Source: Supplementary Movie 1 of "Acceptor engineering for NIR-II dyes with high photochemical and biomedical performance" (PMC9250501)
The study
The authors make small-molecule dyes that fluoresce in the second near-infrared window (NIR-II, 1000–1700 nm), where tissue scatters and absorbs less light, and test them in solution and for imaging in living mice. One water-soluble dye, FT-TQT, is mixed with fetal bovine serum to form a complex, FT-TQT@FBS, used here as the contrast agent.

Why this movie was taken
It is part of the tests of the complex for imaging tumour vasculature. An anaesthetised nude mouse carrying a subcutaneous xenograft of 143B human osteosarcoma cells (inoculated on the right leg) receives FT-TQT@FBS by intravenous injection (10 mg/kg) and is imaged immediately with a zoom-stereo NIR-II microscope. No vascular-disrupting drug is mentioned for this movie. Single view, one channel, shown in cyan (apparently false colour): brightness reports NIR-II fluorescence passing a 1100 nm long-pass filter, 500 ms exposure. The printed clock runs from 0.00 to 99.50 s over 200 frames, about 0.5 s apart. Scale bar 1 mm. Individual structures are not labelled.

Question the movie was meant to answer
Where and when does the dye signal appear in and around the tumour after injection, how does it change over time, and how much vessel detail can be seen?

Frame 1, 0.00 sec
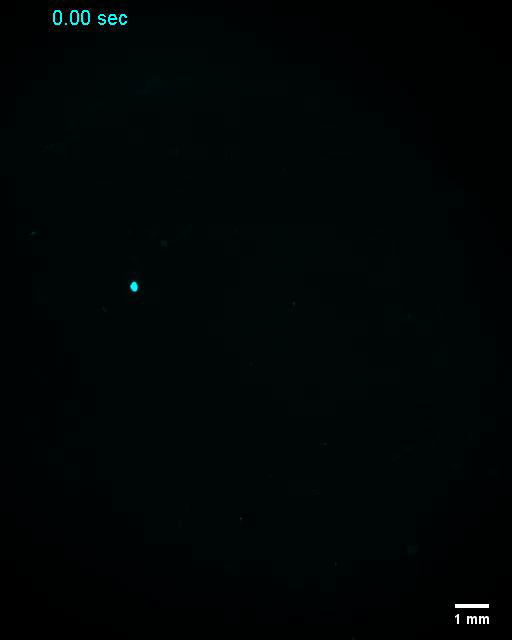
The system is the circulation of a living mouse supplying a subcutaneous 143B osteosarcoma on the right leg. Leg arteries feed the skin, muscle and tumour, and veins drain them. A growing xenograft takes over host vessels and sprouts new ones, which in tumours generally are tortuous, unevenly perfused and leaky. FT-TQT has been premixed with serum, and the dye is probably carried mainly by albumin. A complex of that size should stay largely in the plasma during the first minute or two, so its signal should report blood arrival and volume first, and leakage only later. An intravenous bolus must pass through the right heart, lungs and left heart before it reaches the leg, which usually takes a few seconds in a mouse. The order in which vessels fill can therefore help separate supply from drainage, and the speed of filling reports local perfusion.

At 0.00 s the labelled blood has not detectably reached this tissue. No vessel stands out, and even strong brightening shows only a faint, diffuse glow, probably tissue autofluorescence or residual excitation light. The tumour's borders cannot yet be told from normal tissue. One compact bright spot precedes any vessel filling, so it is probably dye or fluorescent material on the skin rather than perfusion.

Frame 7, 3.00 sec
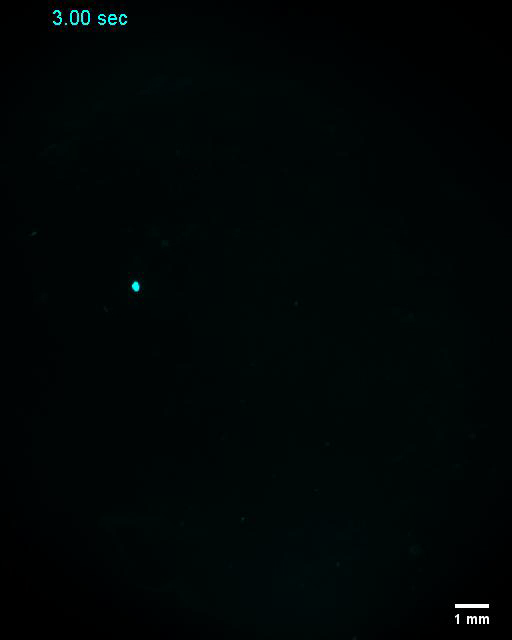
The first labelled blood is now reaching the region, and it arrives abruptly. The tissue holds its baseline until about 2.0 s, brightens slightly by 2.5 s, and by 3.0 s has a distinct glow at one end, opposite the end that was brightest at baseline. A weaker rise extends from there through the centre and along one flank, while the other flank stays near baseline. This one-sided onset suggests that blood enters from that end, probably through deep leg arteries. The glow is broad and soft, as expected when light from deep vessels or perfused muscle scatters on its way out, though spill-over from brighter tissue outside the view is possible.

A few faint lines bordering the glow may be the first superficial vessels, or just skin folds lit from below. The signal is still very weak, so neither tumour vessels nor leakage can be judged. The compact bright spot was already saturated before any dye arrived, so it is not lit by this injection, but it smears briefly at 2.5 s and so moves with the tissue.

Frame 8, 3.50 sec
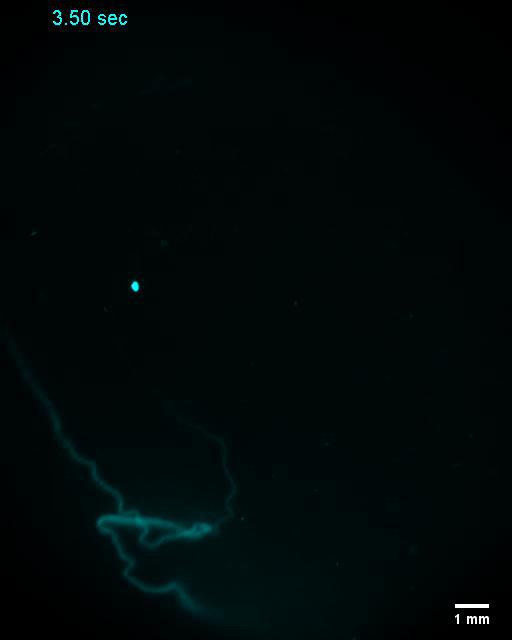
A feeding artery and its branches have now filled with labelled blood within about one frame. The trunk enters from the end where the glow began, winds inward, doubles back in a hairpin and runs about 3 mm to a tight coil. One long branch follows the flank that had lagged, and a finer one curves inward from near the coil. Both fade with distance from the trunk, as expected if the bolus front is still moving outward through them, although narrowing or deeper branches would look similar.

More than a centimetre of path brightened in roughly half a second, before any capillary blush or parallel vein appeared, which strongly favours arterial supply. The faint lines at 3.00 s coincide with the hairpin, so they were this artery starting to fill rather than skin folds.

Such winding is common in arteries remodelled by high tumour flow, but whether these branches feed the tumour or the overlying skin is not yet clear. Their well-defined edges give no sign of leakage so far.

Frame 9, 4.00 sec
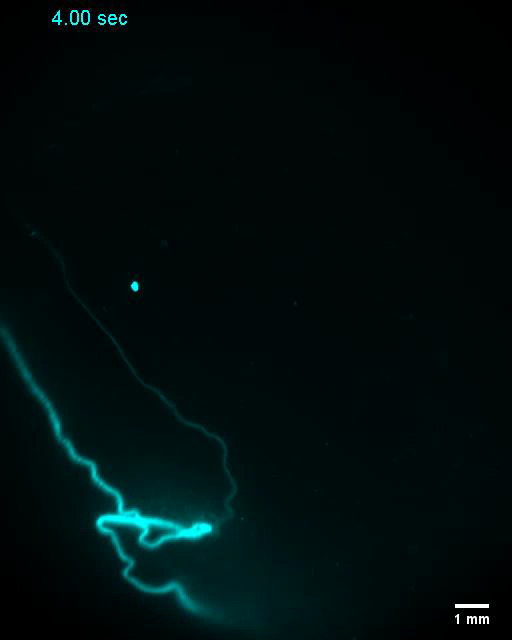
Labelled blood is still surging in through the artery, and its front has travelled along the finer branch. That branch could be followed only partway inward at 3.50 s. It is now traceable about 6 mm farther, toward the same side as the long flank branch, which implies an apparent advance of roughly 12 mm/s. This supports a moving bolus front as a cause of the earlier fading, although rising dye concentration also lifts faint, already-filled segments into view.

The trunk, coil and flank branch brighten strongly without changing course, so more concentrated dye is arriving in the same vessels. Their broader look is probably glare and display saturation rather than dilation.

Both branches run for millimetres with few visible side branches, as conduit arteries do. No capillary network or vein has appeared, and most of the central tissue remains dark, so exchange vessels there have not visibly filled. The soft halo around the trunk is more likely scattered light or deeper perfusion than leakage this early.

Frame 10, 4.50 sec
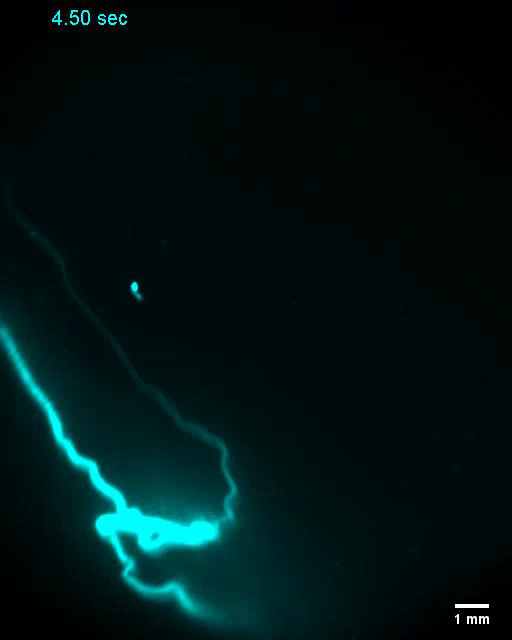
Labelled blood is still building up in the same arterial tree, most strongly downstream of the entering trunk. The flank branch is now intense all the way to the edge of view, and the hairpin and coil have merged as their signal saturates, so their apparent swelling is not evidence of dilation. The trunk near its entry brightens less, perhaps because it lies deeper or because inflowing dye is nearing its peak.

The finer branch brightens near the coil and can be followed about 1–2 mm farther, so its distal segment is still filling. Its middle stretch looks wider and fainter. The compact spot gains a short tail at the same time, and the smear is greatest where the branch runs across that tail's direction, so tissue movement, probably a breath or twitch, explains this better than leakage or a second vessel.

The halo near the coil strengthens, fitting scattered light or deeper perfusion. No vein or resolved capillary network has appeared, so visible filling remains arterial.

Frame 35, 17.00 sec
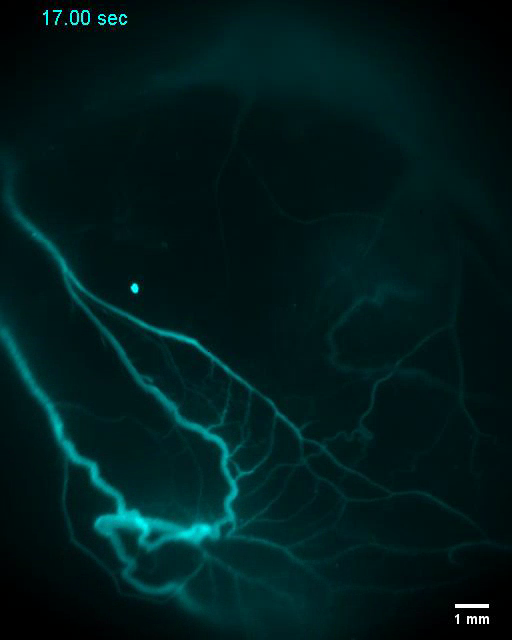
Labelled blood passes from the arteries into drainage, and part of it takes a very short route. The trunk is brightest at about 5–6 s and the inner branch at about 6–8 s. Both lose more than half their signal by 12–13 s as the concentrated dye passes, then recover a little by 15–16 s, so some dye-rich blood is still arriving or already recirculating. The coil narrows as it dims, confirming that its swelling was glare.

Side branches fill from about 6.5 s. One arteriole from the inner branch reaches a neighbouring vessel at 7–8 s and a second at about 9 s, and that vessel begins to light exactly at these contacts. From each contact its signal spreads away from the coil at roughly 1 mm/s, about ten times slower than in the artery. The stretch nearer the coil fills only by 12–13 s, after converging tributaries light. By 16 s the vessel outshines the faded inner branch. Slow filling that outlasts the artery marks it as probably a vein. Its early filling suggests direct arteriovenous shunts, although overlap or short capillary paths could look alike.

A winding vessel on the far side fills from about 7 s, and an irregular loop with a hazy blush emerges from 12–13 s, suggesting slower, possibly tumour-related perfusion. A large zone stays dark inside a diffusely glowing rim: perhaps poorly perfused tumour, or vessels too deep to resolve. Leakage is not evident.

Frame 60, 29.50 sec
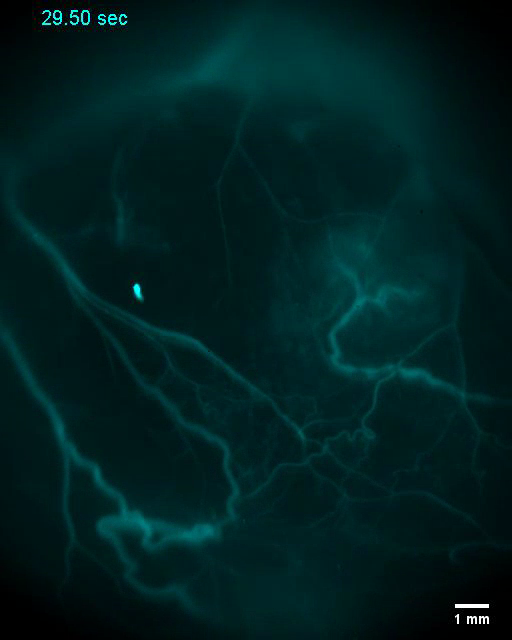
Labelled blood is leaving the arteries and collecting in slower exchange vessels and drainage. Arterial signal dips near 18–19 s, recovers by 21–22 s, then falls by about half by 26–28 s, taking many fine side branches with it. After the first surge, dye-rich blood has therefore come in smaller waves roughly 6 s apart. An uneven injection or recirculation could produce these, and the signal alone cannot separate them.

The irregular loop brightens as the arteries fade. Its tributaries converge from the hazy patch and its signal lengthens toward the nearby edge of view, which marks it as probably a vein draining that patch. Its late filling suggests slow transit, possibly through tumour vessels. The patch also brightens, but pooled capillary blood could explain this as well as leakage.

A thin vessel that joins the flank artery gains an outer segment from about 20 s. It stands out more as the artery dims, although its own signal eases after about 22 s, so it may be a companion vein. Short segments appear inside the dark zone, so it is not wholly unperfused. Brief movements, probably breaths, blur single frames.

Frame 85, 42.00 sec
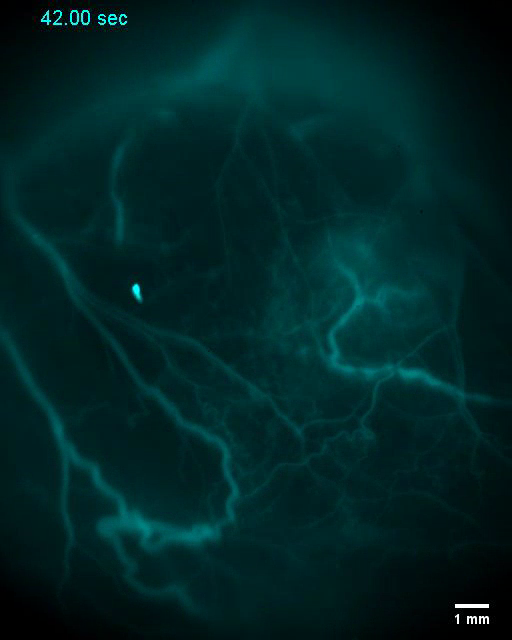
The labelled blood is evening out across the circulation, and two drainage routes now behave differently. The probable vein that outshone the inner arterial branch dims gradually and by 42 s is fainter than that artery, which changes little. This suggests that concentrated first-pass blood is clearing from the vein while the artery carries more evenly mixed blood. The vein looping out of the hazy patch stays bright, consistent with slower or later transit through the tissue it drains, possibly tumour.

The patch spreads toward the centre and becomes mottled, while a tangle of very fine vessels emerges between the main branches. This favours blood filling small vessels, though some leakage cannot be excluded. Meanwhile several thin vessels on the far side fade, and a new line appears beside one, perhaps its companion vein.

Inside the dark zone, one segment strengthens steadily. Parts of that zone are therefore perfused late rather than lacking flow, although large areas still show no resolved vessels.

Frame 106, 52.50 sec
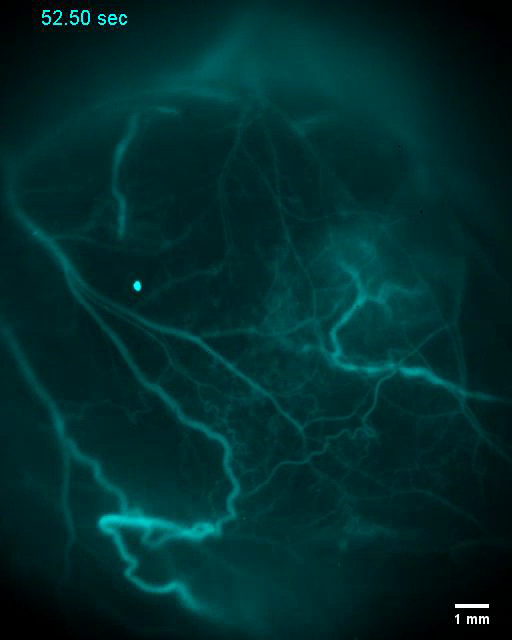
A fresh pulse of dye-rich blood is entering the arterial tree. The trunk, hairpin and coil hold steady to 51 s, then brighten sharply by 52.5 s, with a soft glow around them as at first arrival. The flank branch, distal inner branch and looping vein show little matching rise, so the front has been caught partway and a general illumination change is unlikely. Recirculating dye should be smoothed out by now, so more of the injection has probably entered the blood, as with a slow or repeated delivery.

Before this pulse, the drainage had already begun to refill. The probable vein beside the inner branch was faintest near 38–39 s and has since gained about 70%, so first-pass blood cleared from it and more evenly mixed blood is replacing it. A tributary linking it toward the mottled patch has gained more than half since 42 s, suggesting a second, slower drainage route, while the looping vein is nearly level. Fine vessels and a longer late-filling segment show in the dark zone. Brief movements, probably breaths, blur a frame about every 2 s, but the frames between are equally sharp, so they do not explain these gains. Leakage is still not evident.

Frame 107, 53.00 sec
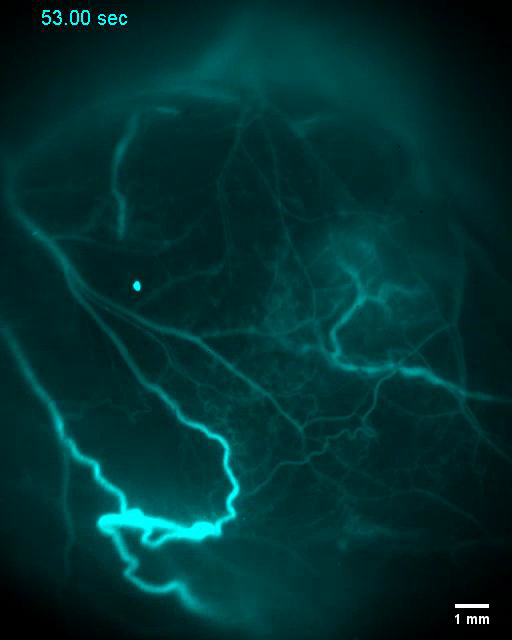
The second dye-rich pulse is moving outward through the same arterial tree as the first. The hairpin and coil now saturate, and both daughter arteries brighten most near their origins and fade with distance. Along the inner branch, the strong rise extends roughly 5–6 mm beyond the coil, an apparent advance near 11 mm/s. This is close to the first pass, so conduit flow seems little changed, although the 0.5 s exposure makes it a rough estimate.

The pulse also tests vessel identity. The probable vein beside the inner branch, the looping vein and the late segment in the dark zone do not brighten, as expected for drainage upstream of which blood must first cross small vessels. The thin vessel meeting the flank artery also stays dim, so it is probably a crossing or companion vein. Farther out, a narrow bright core emerges within the broader flank vessel, perhaps an artery beside its vein. The mottled patch has not yet responded.

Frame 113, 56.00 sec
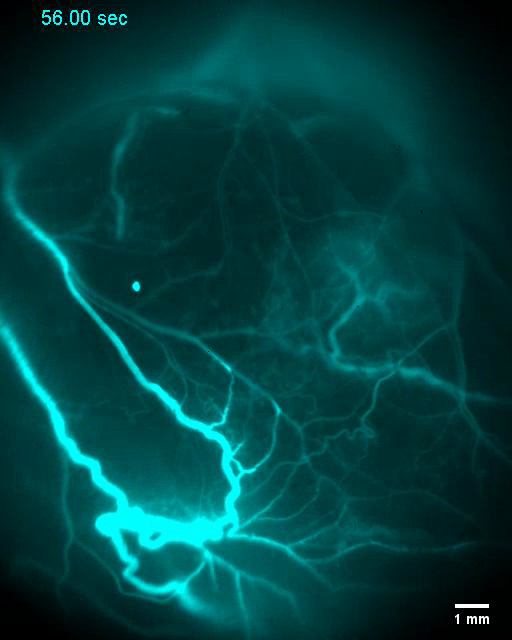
The second pulse has filled both daughter arteries and is now spreading into their side branches. By about 54 s, dye-rich blood brightens the inner artery to the far edge of view. From 54.5 s, short stubs sprout signal along its winding segment and a fan radiates from the coil, and both lengthen to 56 s. One stub advances about 1–1.5 mm/s, far slower than the conduit artery, as expected when flow divides among narrower, higher-resistance arterioles. These are existing vessels filling, not growing. Motion blur at 54 s may hide their true onset.

Two arterioles reach the probable vein by 55.5–56 s, at the same two contacts where it first lit on the first pass. The vein brightens at both contacts, and a thin bright streak starts along it on the side away from the coil. This repetition makes a chance overlap less likely and supports direct arteriovenous shunts, though a short capillary path is still possible. The rest of that vein, the looping vein, the mottled patch and the dark-zone segment show no clear matching rise, so the pulse has mostly not crossed the capillaries. Leakage is not evident; the glow around saturated arteries fits scattered light.

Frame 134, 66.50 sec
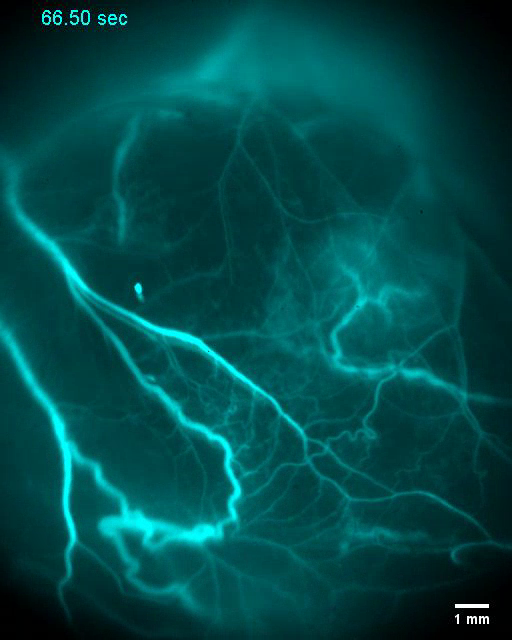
The second pulse crosses into drainage, and the probable inner vein now behaves clearly as one. By 58 s it is bright from the two arteriole contacts toward the far end of the inner artery, while the stretch beyond them, nearer the coil, stays dimmer. Blood therefore enters at those contacts and flows along the vein away from the coil, again at roughly 1 mm/s. The arterioles look continuous from artery to vein, and both passes follow the same route, so direct arteriovenous shunts are now more likely, although short capillary paths remain possible. The stretch nearer the coil and its converging tributaries strengthen by 58.5–61 s, as slower routes deliver.

The thin vessel meeting the flank artery also lights by 57–58 s and stays bright while the coil fades from 63 s, which supports a companion vein. By 66.5 s arteries and arterioles have dimmed and veins dominate, repeating the first pass. The hazy patch, looping vein and background rise only modestly, suggesting slower or more diluted perfusion there. A passing movement blurs the view at 66.5 s, so softer edges do not indicate leakage.

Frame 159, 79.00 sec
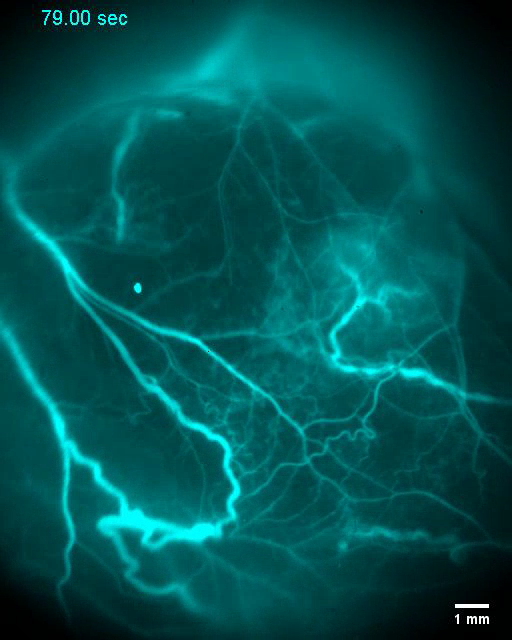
The arteries carry another, weaker wave of dye-rich blood while the fast-draining veins clear the second pulse. Arterial signal stays fairly low to about 69.5 s, peaks near 75–76 s, roughly 40–50% higher in the trunk and distal inner artery but less in the flank artery, and is nearly back down by 79 s. Brief movements blur a frame about every 2 s before, during and after this rise, so steadier tissue does not explain it. It is probably a further small delivery of dye, or possibly recirculation.

The inner vein moves the opposite way and loses about a third of its signal between 69 and 79 s. By 73 s its upstream part has thinned, while the stretch downstream of the tributary from the mottled patch stays brighter, which fits slower blood still arriving from the patch. The flank's companion vein nearly halves by 78 s, supporting its identity. The inner vein shows no matching rise by 79 s, so this wave adds no support for direct shunts.

The looping vein instead gains a third to nearly half between 65 and 79 s. That probably is the second pulse arriving late through a slow bed. Fine vessels become clearer without spreading halos, so leakage is still not evident.

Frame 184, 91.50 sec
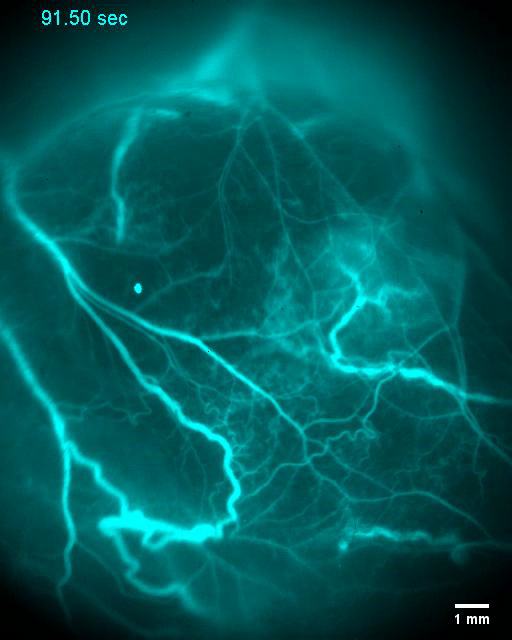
One more arterial wave crosses the leg, and the dye then approaches a more even distribution across arteries, veins and small vessels. Arterial signal is lowest near 79–80 s, peaks at 83–84 s, about 25% higher in the trunk and 50% in the distal inner artery, and settles again by 89–91 s. The peak comes about 8 s after the previous one, so repeated small deliveries or recirculation could both explain the two waves. The flank's companion vein brightens by about half between 78 and 82.5 s and then fades. It leads this arterial peak, so it probably carries the previous wave's return. The inner vein shows at most a slight bump.

The small-vessel bed becomes easier to follow: curled vessels fill out the tangle between inner artery and vein, and a thin winding branch shows across the tissue between trunk and inner artery. In the dark zone, paired lines gain contrast, probably arterioles with companion venules. Brief movements continue about every 2 s, so sustained filling is the likelier reason.

The tributary from the mottled patch gains about a fifth, while the looping vein and patch gain only about a tenth, consistent with slow filling. Vessel edges stay crisp and the patch does not spread, so substantial leakage is not evident at 91.5 s.

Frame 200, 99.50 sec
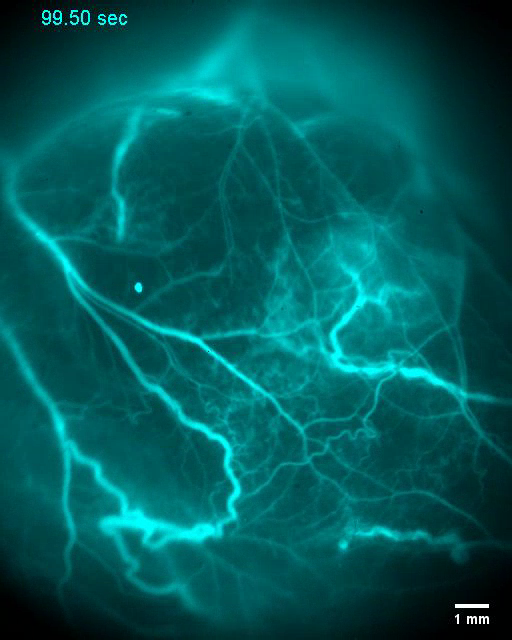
The labelled blood keeps moving toward an even mix. The arteries drift down slowly, by about 5–15% since 91 s, and the coil's saturated core narrows by 99.5 s. Drainage routes now differ. The flank's companion vein loses about a third of its signal, the inner vein holds steady, and the slow compartments still gain a little: the looping vein, the tributary from the mottled patch, the dark-zone segment and a beaded vessel on the side opposite the flank artery. Fast routes are thus clearing dye-rich blood while slow ones are still filling. No sharp new arterial front appears. Brief movements blur single frames near 95, 97 and 99 s, but vessels are sharp between them and the arteries remain dimmer, so blur does not explain the decline.

The tangle, the paired fine vessels and the mottled patch keep their outlines without spreading halos. Most dye therefore probably remains in plasma, as expected for a protein-bound complex. Slow leakage over minutes to hours, which is common in tumours, cannot be excluded in 100 s. The patch remains a candidate tumour bed, but flow timing alone cannot define the tumour's border.

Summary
Arteries bring dye-carrying blood to the tumour-bearing leg, small vessels exchange it, and veins drain it. The tissue was at baseline until about 2 s. A winding artery and its two main branches then filled by 3.5–4.5 s, with an apparent bolus front near 11–12 mm/s. Side branches followed from about 6.5 s. A probable inner vein began to fill at two arteriole contacts by 7–9 s, at only about 1 mm/s, and a looping vein draining a hazy patch emerged from 12–13 s. After smaller waves, arterial signal fell by about half between 22 and 28 s, and dye evened out.

A second dye-rich pulse entered at 52.5 s, probably from slow or repeated injection. It reached the same vein contacts by 55.5–56 s, and veins dominated at 66.5 s. Weaker arterial waves peaked near 75–76 and 83–84 s, from further delivery or recirculation. By 99.5 s arteries, veins and fine vessels were labelled together. Their edges stayed defined, so most dye probably remained in plasma.

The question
The movie answers this partly. Timing and visible detail are clear: baseline at 0.00 s, arteries at 3.5–4.5 s, mixed filling at 42 s, veins dominant at 66.5 s, and the fullest network at 99.5 s, including arterioles, paired fine vessels and a tangled bed. The second pulse (52.5–66.5 s) best separates supply from drainage.

Tumour localisation is not settled. The hazy patch is a candidate tumour bed and the dark zone could be poorly perfused tumour, but without labels or histology the border is unknown. Some vessels may belong to skin or muscle. Depth, breath-like movement about every 2 s and saturation limit measurement, and 100 s is too short to judge slow leakage or retention.

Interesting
1. Possible arteriovenous shunts. On both passes the inner vein lit first at the same two arteriole contacts (7–9 s and 55.5–56 s), then filled away from the coil. Blood may bypass capillaries there; large shunts are known in some other tumours, such as a third of glioblastoma patients in one study (PMC6584644). Confidence is moderate, because short capillary paths could look alike, and the later, weaker waves gave no clear matching rise. Faster, depth-resolved imaging, or injected microspheres too large for capillaries, would test this.

2. Uneven transit. The looping vein and patch showed no step with the second pulse, but each roughly doubled gradually between 53 and 99.5 s. A beaded vessel on the side opposite the flank artery rose even more. Late filling is fairly certain; slow tumour perfusion as its cause is a guess. Transit-time maps after one rapid bolus, compared with hypoxia staining and histology, would test it.

3. A hairpin and coil in the feeding artery. High tumour demand may have remodelled it. The winding is clear, but its cause is uncertain. Imaging the same leg before and during tumour growth, alongside the uninoculated leg, would separate remodelling from normal anatomy.

